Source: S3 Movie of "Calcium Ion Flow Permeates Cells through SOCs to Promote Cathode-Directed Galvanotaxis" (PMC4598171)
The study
The authors culture cells in a narrow PDMS chamber (20 mm × 0.8 mm × 0.17 mm), pass direct current along it through agar bridges, film cell movement (galvanotaxis), and test which ions and signalling pathways matter.

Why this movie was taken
It tests the calcium chelator EGTA (2.5 mM) added to the medium at only one end of the chamber. The cells are primary dermal fibroblasts from newborn mice, in a 5 V/cm field. Transmitted-light time-lapse; no fluorescent marker is described, so the green is taken to be only image tint. Single panel. At the start, labels read "EGTA in this side" (left) and "No EGTA in this side" (right), and the EF arrow points right, which we read as anode left, cathode right. The electrodes were later exchanged, so that EGTA was in the cathode medium; watch for changed labels or arrow. The methods give one image every 6 min, but the exact timing of this file is unsure; the first frame is marked "1h" and the last has no time label. Scale bar 100 µm.

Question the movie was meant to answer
Does the effect of EGTA on fibroblast movement and direction in the field depend on whether it is on the anode or the cathode side?

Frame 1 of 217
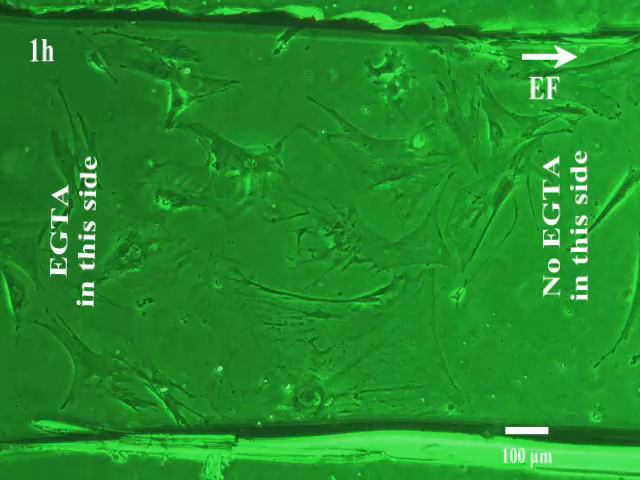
These are primary mouse dermal fibroblasts, crawling cells that push out an actin-rich lamella, grip the substrate through integrin adhesions, and use myosin to pull in the rear. In a DC field, many cell types bias this cycle toward one electrode. At 5 V/cm, a cell 100 µm long along the field has about 50 mV across it, so its anode-facing membrane is hyperpolarised and its cathode-facing membrane depolarised. This could make Ca²⁺ entry, and therefore contraction and adhesion turnover, unequal at the two ends. EGTA binds extracellular Ca²⁺, and adding it to one reservoir asks whether the side of Ca²⁺ removal matters. How much reaches these cells is unknown: electro-osmotic flow and electrophoresis of the EGTA anion probably act on it in opposite directions. The view spans only about 1.5 mm of the 20 mm chamber, so the labels name distant ends, and cells at the two edges of the view may meet rather similar Ca²⁺.

At the 1 h mark, with EGTA on the presumed anode side, most fibroblasts are still attached and well spread. Broad, thin lamellae and long tapering processes show that adhesion and tension are being maintained. The processes point in many directions, so the population has no obvious common polarity yet. A few cells look more compact and refractile, including one in the close-up, which may reflect partial retraction or ordinary variation. Migration cannot be judged from one frame.

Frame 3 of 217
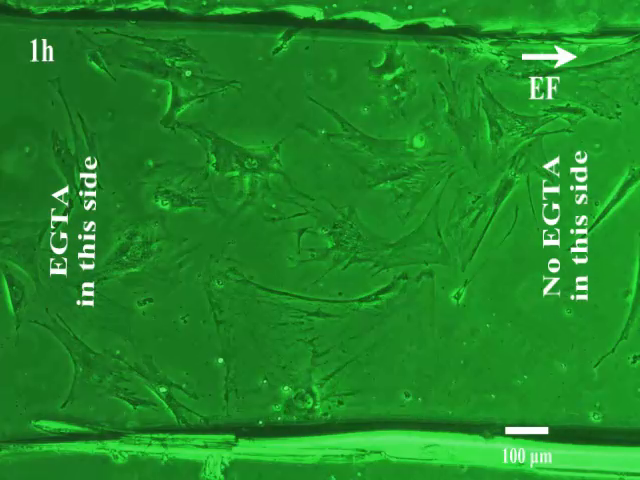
A very broad, flat fibroblast sheet in the lower middle of the chamber loses hold of the substrate on its cathode-facing side. Its far lower corner and the long process along its base are gone, leaving a diagonal margin and short spikes beside the rounded body, probably retraction fibres still anchored at old adhesions. Little changes at first; most of the loss comes in the last step, which fits adhesions failing under myosin tension and the lamella recoiling, rather than slow crawling. The sheet may include more than one cell.

On the anode-facing side a dark edge has become distinct, so that margin may be thickening or pulling in too; it shows no clear advance. The upper arched edge stays taut, and most neighbouring cells barely move.

Retraction toward the anode could be a first sign of rear release in the field, but one event cannot separate that from random retraction or an EGTA effect on adhesion.

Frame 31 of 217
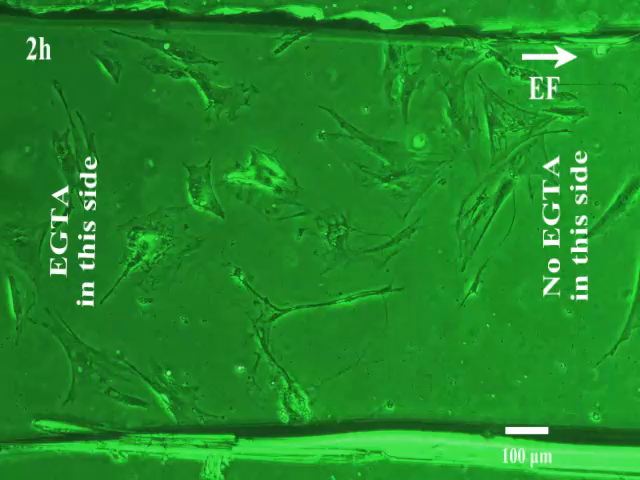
Contraction is now outpacing spreading in many fibroblasts. The broad sheet collapses early in the interval into taut strands that settle as a Y, drawn between a few remaining anchorages, as expected if myosin tension thins the lamella until the surviving adhesions balance it. Its rounded body by the lower wall breaks into bright, bleb-like lobes. Its anode-facing margin pulls in as well as its cathode-facing one, so I withdraw the idea of directional rear release: this is shrinkage from both sides, though more from the cathode side. A second large cell in mid-chamber goes the same way about midway: its body bunches into bright lobes while its wide cathode-directed lamella thins to strands. Such blebbing could be extreme cortical contraction or the start of cell death.

Several cells in the anode half also become compact and refractile, yet stay attached, and at least three shift toward the cathode by about 40–100 µm; one loses its link to a neighbour. The cell nearest the EGTA label first loses an anode-side arm and contracts, then extends a new, straight process about 70 µm toward the anode while its body stays put. Cells near the cathode mostly thin their lamellae and change place little.

Falling extracellular Ca²⁺ could weaken adhesion, but the field alone might also cause retraction. A cathodal bias is possible, not yet established.

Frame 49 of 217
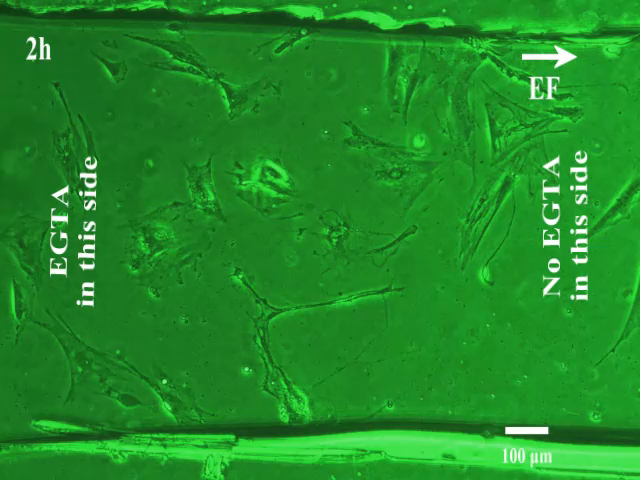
Several fibroblasts now shift toward the cathode, so the cathodal bias looks stronger. The cell nearest the EGTA label goes on extending its thin anode-directed process by about another 10–15 µm while its body hardly moves, so this is an outgrowth rather than a trailing tail. Soon after mid-interval the tip abruptly lets go, recoils into a short knob and merges with the body, as expected when myosin tension overcomes a few tip adhesions. The anode-directed protrusion was therefore made but not stabilised. Afterwards the cell flattens, keeps a thin lamella on its cathode-facing side, and its body shifts about 25 µm that way.

Near the upper wall, a fibroblast advances about 50 µm toward the cathode behind a fan-shaped lamella, trailing a taut tail. In mid-chamber, an elongated cell also shifts that way as its anode end shortens, while its neighbour spreads. Toward the EGTA-free end, a small bright-bodied cell with a long process moves about 35 µm cathodally and rounds. The Y-shaped cell stays anchored.

Re-spreading argues against progressive adhesion loss from EGTA here. Anode-side EGTA, at whatever dose arrives, has not stopped protrusion; the field probably biases which protrusions last.

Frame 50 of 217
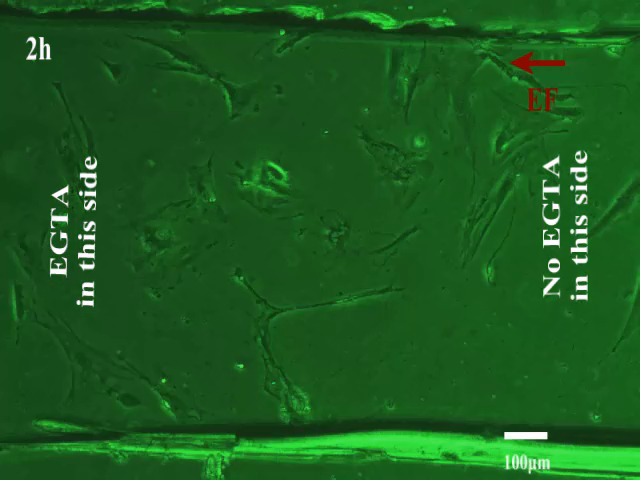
The field is now reversed, so the anode-side EGTA test ends here and the cathode-side test begins. The EF arrow points toward the unchanged EGTA label, which puts EGTA in the presumed cathode medium, as the authors planned. Each fibroblast's formerly depolarised face is now hyperpolarised, and a cathodal response would now carry cells toward the EGTA side.

The cells show no re-aimed migration yet, but some have contracted. A triangular fibroblast near the EGTA-free end loses its broad lamella and becomes a small, refractile body with a process still reaching toward the new anode. The mid-chamber pair also draws in its lamella on that side, leaving a ragged, compact mass. The Y-shaped cell and most long processes hold their places, so adhesion has not failed generally. Dimmer illumination may hide some thin lamellae.

Both frames read 2 h, but recording may have paused for the switch, so I can't time these retractions. Field reversal, handling or a change in Ca²⁺ could each have caused them.

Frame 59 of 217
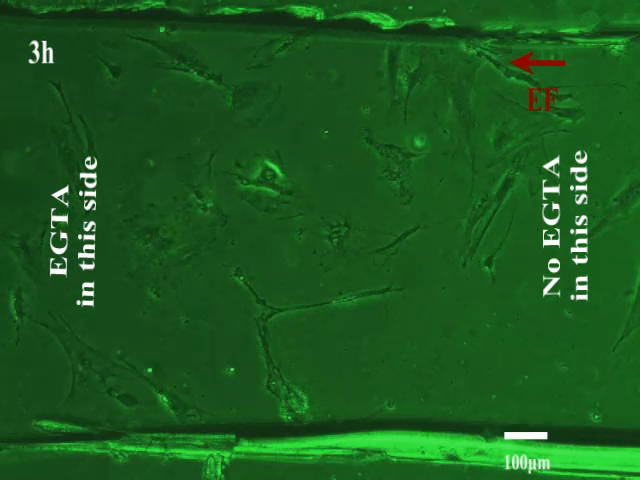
The fibroblasts are recovering spread shape after the field switch, but they have not yet re-aimed as a population. Near the EGTA-free end, the small refractile triangular cell flattens again, keeping its process, and another bright-edged cell nearby thins out. In mid-chamber, the ragged mass becomes a smoother triangle and draws out a tail across the field axis. Actin-driven spreading probably regains ground in the first two cells, making their contractions around the switch look more like a passing disturbance than sustained adhesion loss.

The fan-bearing fibroblast near the upper wall keeps broadening its lamella toward the old cathode, now the presumed anode. Its nucleus becomes visible well forward within the fan, and a thin arched margin lies beyond it, so this front outlasts the reversal. Its refractile neighbour hardly moves, one ragged cell draws in, and the Y-shaped cell holds still.

EGTA on the cathode side has therefore not visibly stopped protrusion. Whether it blocks reorientation, or repolarisation is merely slow, cannot yet be told.

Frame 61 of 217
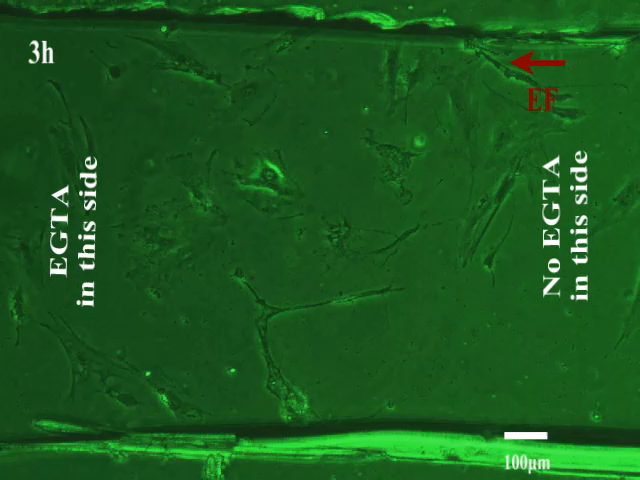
The fibroblasts have still not re-aimed after the field switch. Over this short interval their adhesions largely hold: the Y-shaped cell, the mid-chamber triangular cell and most tails keep their anchorages. The turnover behind reorientation therefore has not yet shown up across the population.

The clearest change is local contraction near the EGTA, presumed cathode, end. A small fibroblast near the upper wall draws its flat triangular body into a rounded knob, leaving a thin stalk toward the EGTA side. The picture is refreshed in this step, so the change may have built up somewhat earlier. The broad sheet near the EGTA label also looks more granular and the fan's rim more distinct, but neither outline has clearly moved; the sharper picture accounts for both.

One rounding cell is compatible with weakened adhesion or with ordinary shape cycling, and it cannot be tied to Ca²⁺.

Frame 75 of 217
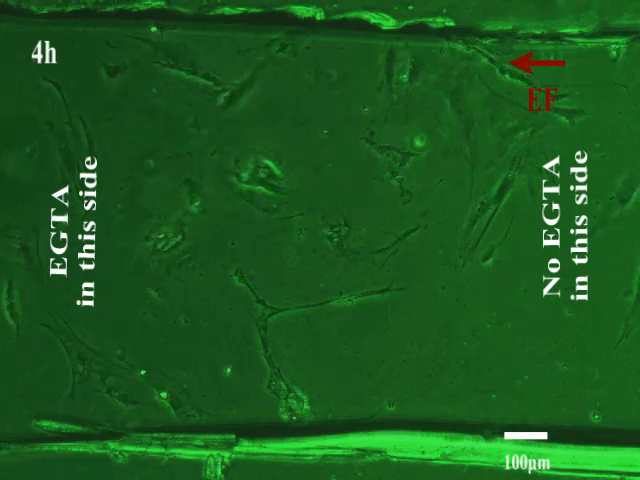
Contraction is prominent among the fibroblasts in the EGTA-side, presumed cathode, half. The broad sheet near the EGTA label gradually gathers its centre into a compact, refractile body; its thin margins fade, though they may be hidden rather than lost as fine detail blurs. The neighbouring cell loses its processes and becomes a small bright knob.

Near the upper wall, the fan-bearing fibroblast finally gives up its anode-facing lamella. The fan thins first, then quickly becomes a taut, oblique band, as expected when myosin tension narrows a lamella between surviving anchorages. The old front has therefore not outlasted the reversal indefinitely. At the end of the interval small dark patches appear on the cathode side of the band, possibly the ragged edge of a new front, but the connection to the body is not yet clear.

One cell at the EGTA-side edge shifts about 15–20 µm toward the cathode, and the small knob's body about 25 µm. The Y-shaped cell and most EGTA-free-end cells hold their places. Similar cells also contracted with EGTA on the anode side, so cathode-specific inhibition is not established.

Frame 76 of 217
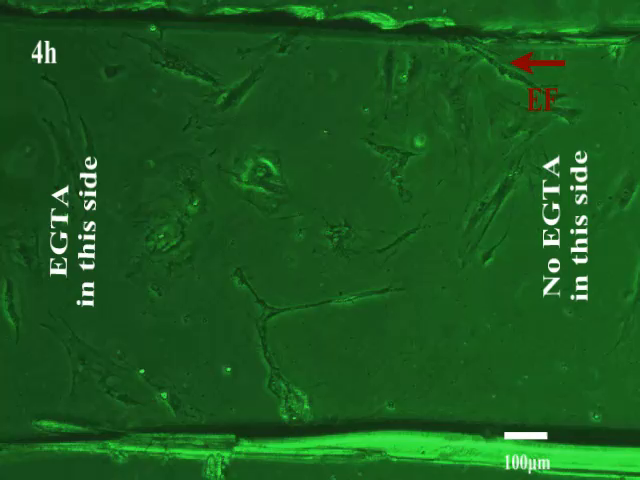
The former fan-bearing fibroblast now shows a front on the opposite side: a ragged dark edge lies about 80 µm from its oblique body, toward the new cathode and EGTA. A faint patch was already there, so the lamella was not made within this one step; the sharper picture reveals it. Its anode-facing fan has gone, so this cell is repolarising, although its body has not yet moved.

The other fibroblasts keep their positions and anchorages. The Y-shaped cell's three arms, the ragged mid-chamber cell and the long processes at the EGTA-free end all hold.

The compact cell near the EGTA label shows a rounder, granular body with faint flat material around it, and the knob beside it shows a wide, thin skirt. Thin margins also sharpen at the EGTA-free end, so picture quality accounts for most of this. Image blur had exaggerated the EGTA-side collapse, and selective adhesion loss on the cathode side has little support.

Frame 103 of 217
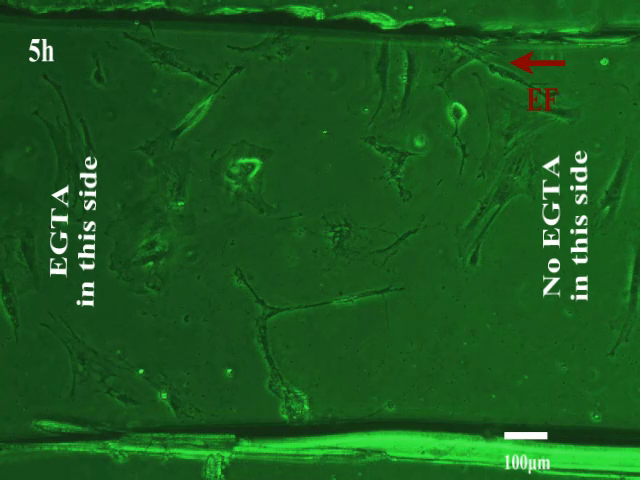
Several fibroblasts now crawl toward the new cathode, although EGTA is on that side. Near the upper wall, the former fan-bearer thins into a taut spindle: its ragged front advances about 115 µm, its body about 80 µm and its tail end only about 40 µm, so the front leads and the cell lengthens.

The refractile cell beside it shifts its body about 40 µm cathodally, trailing an anode-side tail, while the compact cell near the EGTA label spreads a wide, thin lamella, mainly on its cathode-facing side. That re-spreading confirms its adhesions had not failed. Toward the EGTA-free end, the small dark-bodied cell moves about 30 µm the same way, and an elongated cell by the edge of the view shifts about as far while turning across the field. The response is therefore not limited to one part of the view.

Also toward the EGTA-free end, a broad, flat fibroblast rounds up rapidly late on into a bright body, leaving thin processes anchored. That is how fibroblasts often enter mitosis, so it cannot be read as a field or EGTA response. The Y-shaped cell stays put.

Repolarisation was probably slow rather than blocked, although the local Ca²⁺ level remains unknown.

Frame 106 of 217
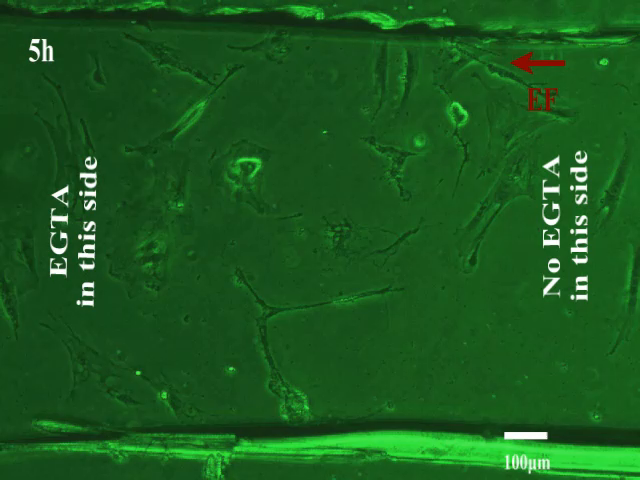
The fibroblasts continue the protrusive part of crawling toward the new cathode, with little rear release over this short interval. The spindle cell near the upper wall pushes its ragged front about 30 µm farther toward the EGTA side. Its body shifts by perhaps 10 µm while the tail tip stays anchored, so the cell is lengthening. Actin-driven extension probably now leads, loading the rear adhesions before they slip.

The re-spread cell near the EGTA label keeps its wide lamella, perhaps with a slightly farther cathode-facing edge, and its refractile neighbour keeps its thin skirt with little body movement. Both are still gripping the substrate.

Toward the EGTA-free end, the rounded fibroblast indents into two lobes between its anchored processes, the first sign of a cleavage furrow, so its rounding is probably mitotic. The Y-shaped cell stays put. One clear advance supports slow repolarisation rather than a block by cathode-side EGTA, but adds little about the population.

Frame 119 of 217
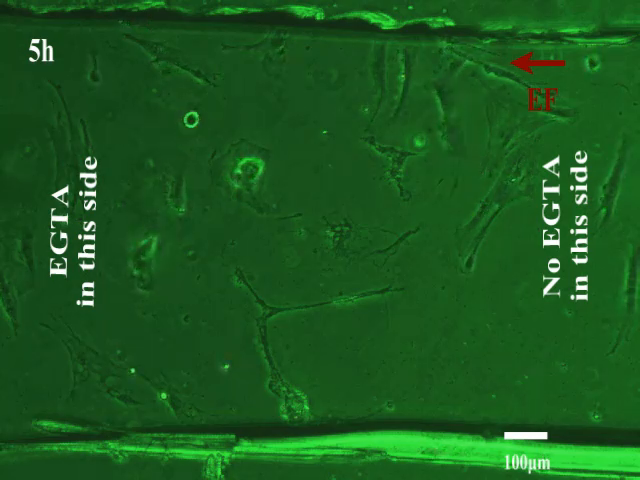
A fibroblast toward the EGTA-free end completes division: its bright, rounded body pinches into two lobes, as expected when an actomyosin ring drives cytokinesis, and the daughters separate largely across the field axis. They then flatten quickly into thin, low-contrast cells as adhesions re-form, probably along the retraction fibres that held the mother.

Near the upper wall, the cathode-directed spindle cell loses front and tail abruptly mid-interval, collapsing into a smooth, round body near its former centre and giving up its recent frontal gain. This could also be mitotic rounding, but no cleavage is visible, so loss of adhesion in low Ca²⁺ remains possible. The re-spread cell near the EGTA label draws in its wide lamella late on, while its body ends about 30 µm nearer the cathode. Its spreading was temporary, but it was followed by travel. Its refractile neighbour and the Y-shaped cell stay put. Mitosis now complicates reading any rounding as an EGTA effect.

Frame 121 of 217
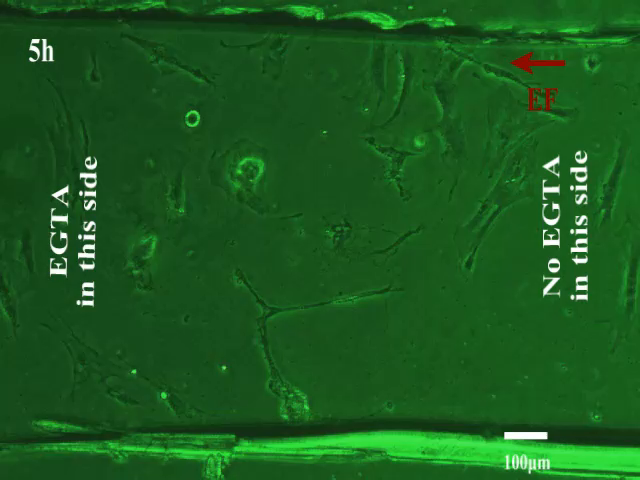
The fibroblasts mostly hold their adhesions over this short interval, with no clear cathode-directed migration. The former spindle cell near the upper wall remains a smooth, refractile ball in almost the same place. Remaining in place without drifting suggests it is still tethered, though a loosely settled cell in still medium could look the same. With neither cleavage nor re-spreading, mitotic rounding and adhesion loss in low Ca²⁺ both remain possible.

Its refractile neighbour keeps its thin skirt and anchored anode-side tail, so substrate grip has not failed generally even on the EGTA side. Toward the EGTA-free end, a slender fibroblast near the upper wall bends its far tip about 20–30 µm toward the cathode, and a cell beside it appears broader, probably spreading; sharper contrast may explain part of this. These are local protrusions without whole-cell travel, so they add little to the test of cathode-side EGTA.

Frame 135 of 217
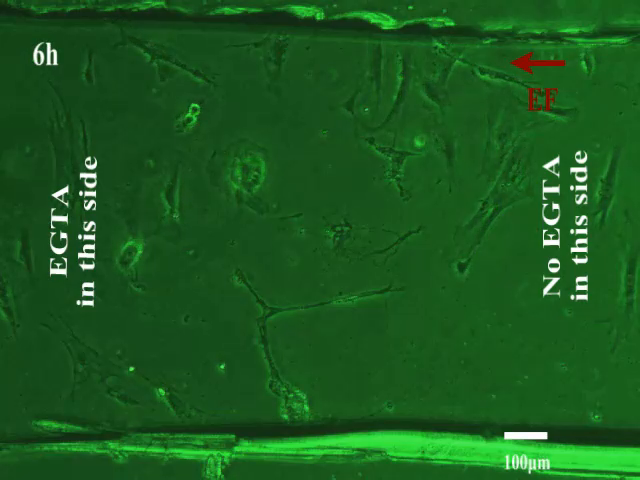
The rounded fibroblast near the upper wall, the former spindle, completes cell division, so its collapse by frame 119 was mitotic rounding rather than adhesion loss in low Ca²⁺. It first elongates across the field axis, then quickly pinches into two refractile lobes, as expected when an actomyosin ring tightens. The daughters stay touching while their axis tilts, and the one nearer mid-chamber is starting to flatten, so adhesion is probably re-forming. Division and early re-spreading can therefore proceed at whatever Ca²⁺ level remains here.

The cell near the EGTA label flattens, then becomes compact again late on, while its body moves steadily about 30 µm toward the cathode. It draws its rear off a small particle that has lain on the substrate since the start. Its refractile neighbour flattens in place, and the Y-shaped cell stays anchored. Toward the EGTA-free end, the small dark-bodied cell also creeps about 10 µm cathodally. Cathode-side EGTA has not abolished movement toward it, but these modest displacements cannot show whether the population's directional response is weakened.

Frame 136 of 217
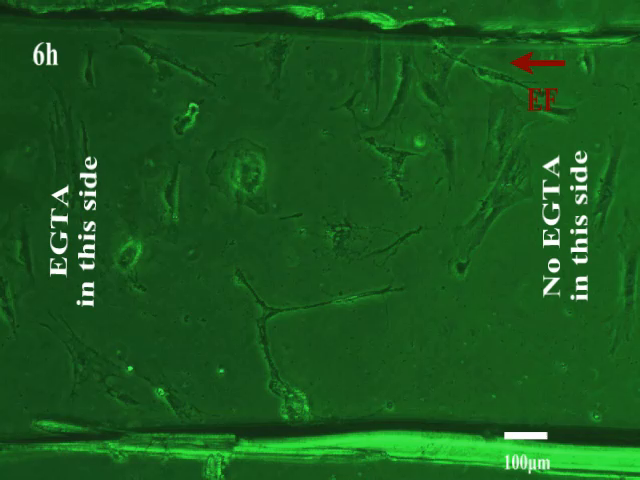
The newly divided pair near the upper wall continues returning to interphase shape. The daughter nearer mid-chamber loses most of its refractile rim and takes on a darker, irregular outline, as expected when a cell leaves mitosis and rebuilds its adhesions. Its sister stays rounder and brighter, and the two are still touching, so a thin bridge may remain between them; abscission cannot be judged here. Early re-spreading is thus continuing.

The broad fibroblast with a granular centre, between this pair and mid-chamber, shows a wide, thin lamella with a ragged, cathode-facing edge. That edge was already present, and fine margins sharpen across the whole chamber as the picture refreshes, so it is not a new protrusion. It does show that this cell is well attached.

The compact cell near the EGTA label and the Y-shaped cell hold their places, so this step adds no evidence on direction.

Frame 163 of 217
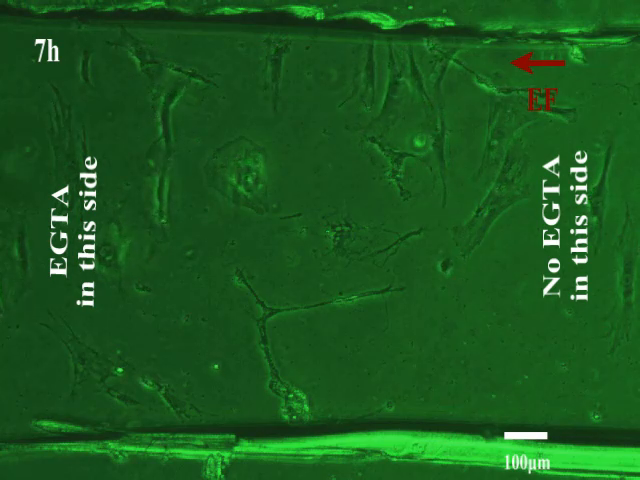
The post-mitotic fibroblasts finish re-spreading and, with their neighbours, drift toward the new cathode despite EGTA on that side. The divided pair near the upper wall first loosens and flattens, then draws out into a thin, end-to-end arrangement across the field axis; where one daughter ends and the other begins cannot be told. It shifts about 50 µm cathodally, mostly early on. Its formerly refractile neighbour lengthens across the field too, shifting about 25 µm.

The cell near the EGTA label spreads thin again and moves about 60 µm the same way, leaving the old substrate particle well behind.

Toward the EGTA-free end, a small rounded cell creeps about 40 µm cathodally as it separates from a broad fibroblast's tapered end, while another cell lengthens a process across the field. Lying across the field while moving along it is how fibroblasts respond in other work: 3T3 cells in 5.5 V/cm turned perpendicular over about two hours and moved mostly to the cathode (PMC3608730). The alignment here is therefore probably part of the field response, although division axis and neighbour contact could add to it.

The Y-shaped cell and granular cell stay anchored, so the response remains uneven.

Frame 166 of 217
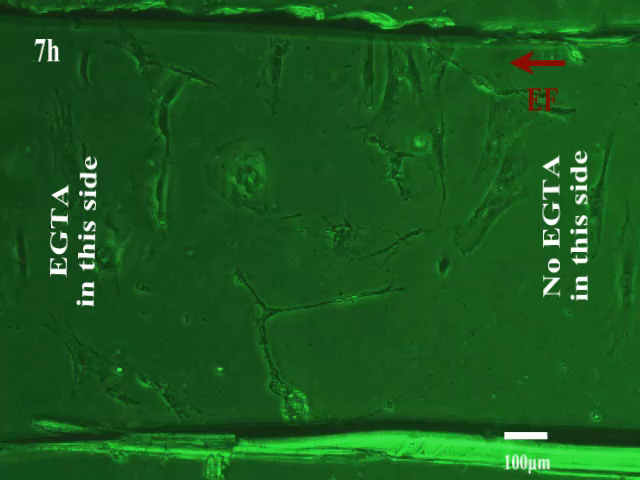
The fibroblasts hold their positions and anchorages over this short interval. At the pace of the recent drift they would move only about 5 µm, near the limit of what can be seen, so an apparent standstill here does not mean that migration has paused. The re-spread daughters near the upper wall keep their anchorages, and the neighbour stretched across the field keeps its orientation. The cell near the EGTA label shows crisper, tapered margins. Fine edges sharpen throughout the view, so this is a sharper picture rather than new protrusion.

The granular cell's thin lamella changes contrast around an unmoved centre, and the Y-shaped cell and broad fibroblasts toward the EGTA-free end stay attached. The step says nothing either way about whether cathode-side EGTA affects direction.

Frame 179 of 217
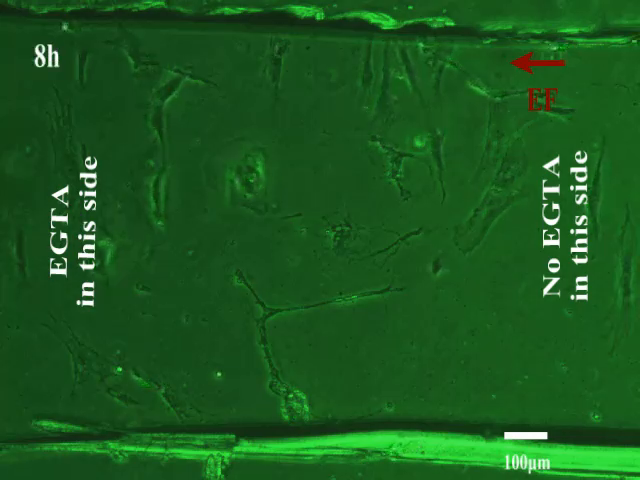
A slow cathodal drift continues in several fibroblasts. The cell near the EGTA label moves its trailing edge and body roughly 25 µm farther toward the cathode, and its front half passes behind the printed label. What remains visible looks narrower and more refractile because much of the cell is now hidden, so retraction of its lamella cannot be judged.

The cells stretched end to end across the field near the upper wall keep their alignment. The wall-side cell body broadens, leaving only a narrow stretch between it and the next, and the lower end shifts about 10 µm cathodally, close to what I can resolve. Toward the EGTA-free end, the small dark-bodied cell creeps about 20 µm the same way, and an elongated cell beyond the label lies across the field.

The granular cell's cathode-facing lamella looks narrower, but loss of fine detail may hide thin margins; its centre and the Y-shaped cell stay anchored. Cells toward both ends of the view move the same way, as expected of a shared response to the field rather than to a local EGTA gradient.

